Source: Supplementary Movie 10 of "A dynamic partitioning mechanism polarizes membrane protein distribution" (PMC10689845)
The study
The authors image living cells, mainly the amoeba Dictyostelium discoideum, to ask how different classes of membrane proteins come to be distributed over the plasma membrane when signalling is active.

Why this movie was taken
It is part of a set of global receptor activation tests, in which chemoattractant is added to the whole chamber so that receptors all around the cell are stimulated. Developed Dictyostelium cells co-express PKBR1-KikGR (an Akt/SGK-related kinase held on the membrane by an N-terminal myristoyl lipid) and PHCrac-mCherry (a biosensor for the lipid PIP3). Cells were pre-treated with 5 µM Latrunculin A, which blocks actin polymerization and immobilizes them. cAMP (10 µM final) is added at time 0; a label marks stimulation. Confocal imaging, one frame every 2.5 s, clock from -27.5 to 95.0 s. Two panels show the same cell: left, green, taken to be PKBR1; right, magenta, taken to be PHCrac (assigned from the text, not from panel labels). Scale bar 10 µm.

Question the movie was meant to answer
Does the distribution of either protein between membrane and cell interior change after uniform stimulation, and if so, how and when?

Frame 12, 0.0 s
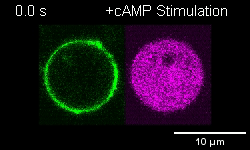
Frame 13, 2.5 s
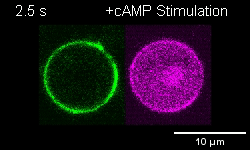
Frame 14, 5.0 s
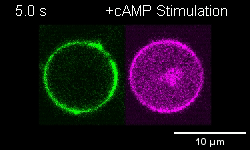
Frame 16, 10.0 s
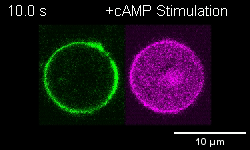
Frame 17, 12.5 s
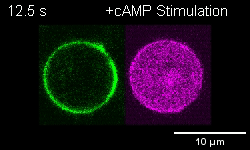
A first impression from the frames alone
The PIP3 pulse is weakest and ends earliest where PKBR1 was already densest. Seen: under uniform cAMP, with no actin-driven shape change, the PHCrac rim is not uniform. It is weak on the flank where PKBR1 already formed a dense arc before cAMP, nearly gone there by 10.0 s, and lingers on the opposite side at 10.0-12.5 s. Established: PHCrac reports PIP3, and the lipid is set by PI3-kinase and by PTEN and other phosphatases. Inference: the round cell may carry a pre-existing back-like membrane domain that favours the myristoylated kinase and resists or clears PIP3 faster, so a uniform stimulus reveals a hidden polarity. Against it: PHCrac is also weak on a stretch with only moderate PKBR1, and is strong at the PKBR1-rich bulge at its peak.

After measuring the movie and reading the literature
PIP3 pulse weakest on one PKBR1-rich flank
In one evenly stimulated, immobilised amoeba the brief PIP3 signal was weakest on a flank rich in the kinase PKBR1, but an equally PKBR1-bright spot in the same cell responded normally and none of five other cells, carrying other markers, showed the same match.

The tests this idea most needs cannot be run here: a second PKBR1 cell under global cAMP, and PTEN and a neutral membrane dye in the same cell. The nearest test available, other markers in the same assay, went against it: in 0 of 5 other cells was the PIP3 response weakest where the green protein was densest.

cAMP added all round a latrunculin-treated Dictyostelium cell is treated in the paper as switching the membrane on uniformly. In this cell it did not. Unwrapping the rim shows a PHCrac pulse whose spatial variation is 0.21 of the mean, against 0.06 from noise. The weakest arc lies exactly on the broadest PKBR1-dense arc, at the right. Its peak is 54, against 78 on the opposite side, a difference of 24.5 with a noise interval of 15-31. The paper's Fig. 3c prints the same cell, and the faint right rim can be seen there.

The timing claim is weaker. The right flank fades about 2.3 s before the opposite side, roughly one frame, but not securely before the top, the bulge or the PKBR1-poor gap.

The spatial rule also fails within the cell. The bulge at upper right is similarly rich in PKBR1 and responds almost fully, while the lower left and the gap respond weakly with moderate or low PKBR1. The whole-rim correlation is -0.34, with p from 0.014 to 0.052 depending on the null, and becomes +0.11 once the right arc is removed. Uneven red light or a membrane fold is unlikely, because the red cytosol on that side is normal and the two colours differ in opposite directions.

Uneven recruitment itself is common: it exceeds expected noise in 6 of 6 cells, marginally in one. I therefore favour regional variability that coincides, by chance or in part, with back-like membrane. That is inference; no cause was tested. A resistant back domain remains possible for this arc, since PKBR1, CynA and PTEN are excluded from PIP3 waves in such cells and PTEN and PIP3 exclude each other. My method's positive control was only partial. PKBR1 also shifted during the movie, but the trend preceded cAMP.

The paper averages cytosolic intensity in this assay and does not analyse angle. What is new is one unreported, internally inconsistent coincidence in one cell.

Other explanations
1) Pre-existing back-like domain resists or clears PIP3 (the reader's reading), about 20%, lowered after the count. For: lowest amplitude on the densest broad arc; earlier decay than the opposite side; PTEN/PIP3 mutual exclusion in latrunculin cells. Against: bulge responds fully; lower left and gap weak without dense PKBR1; decay not earlier than top, bulge or gap; 0 of 5 other cells. Method control is only partial: in the lower CynA cell of Movie 9 before cAMP raw r is -0.63 to -0.68 (p 0.04-0.17), but deviations from the median pattern were significant in just 1 of 3 pre-cAMP windows.
2) PKBR1 moving away from PIP3 during the pulse: change vs PHCrac r -0.56, p 0.08; the same trend precedes cAMP (r -0.32, p 0.06) and persists to 95 s. Not separable from drift.
3) Optics (uneven light, tilt, fold, polarisation), under 10%. Red cytosol is normal on the right and a fold should brighten both colours. A two-fold component (13.8 vs one-fold 8.9) leaves a small polarisation effect untested.
4) Uneven cAMP arrival, about 5%: the right rim is weak at 2.5 s, but its end is not late.
5) Focus shift at addition: small shifts seen; would not easily change the colours oppositely.

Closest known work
PMC10689845 (source, opened in passages): nearest. Same markers and drug, PKBR1 excluded from PIP3 crescents. Differs: waves; no test of whether pre-stimulus PKBR1 predicts the local response to global cAMP. What is left as new is only that comparison, in one cell and inconsistent along its rim.
PMC6203803 (opened in passages): PIP3 and PTEN exclude each other in latrunculin-treated Dictyostelium; cAMP reduces membrane PTEN. Differs: PTEN, no regional comparison of a uniform pulse in passages read.
PMC4859573 (opened in passages): model; cites an essentially uniform first Ras phase. Differs: gradients, Ras. Its reference list names Postma 2004 on self-organising patches, not opened, a lead only.
PMC11079865 (opened in passages): curvature guides or pins PIP3 waves in actin-inhibited cells; another source of unevenness.
PMC6432713 (abstract opening only): stochastic local Ras excitation.

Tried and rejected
Graded PKBR1-PIP3 relation: lost without the right arc, borderline by surrogate (p 0.052). Peak-only amplitude: not significant; wide band weaker. Earliest end: not shown against top, bulge or gap. Red illumination fall-off: rejected. Late cAMP arrival: unsupported. Repeat with Gβγ, R(+8)-Pre, CynA or cAR1: 0 of 5 cells; cells in Movies 11 and 13 are small (radius about 14 px) and noisy. PKBR1 displacement by the pulse: trend predates cAMP.

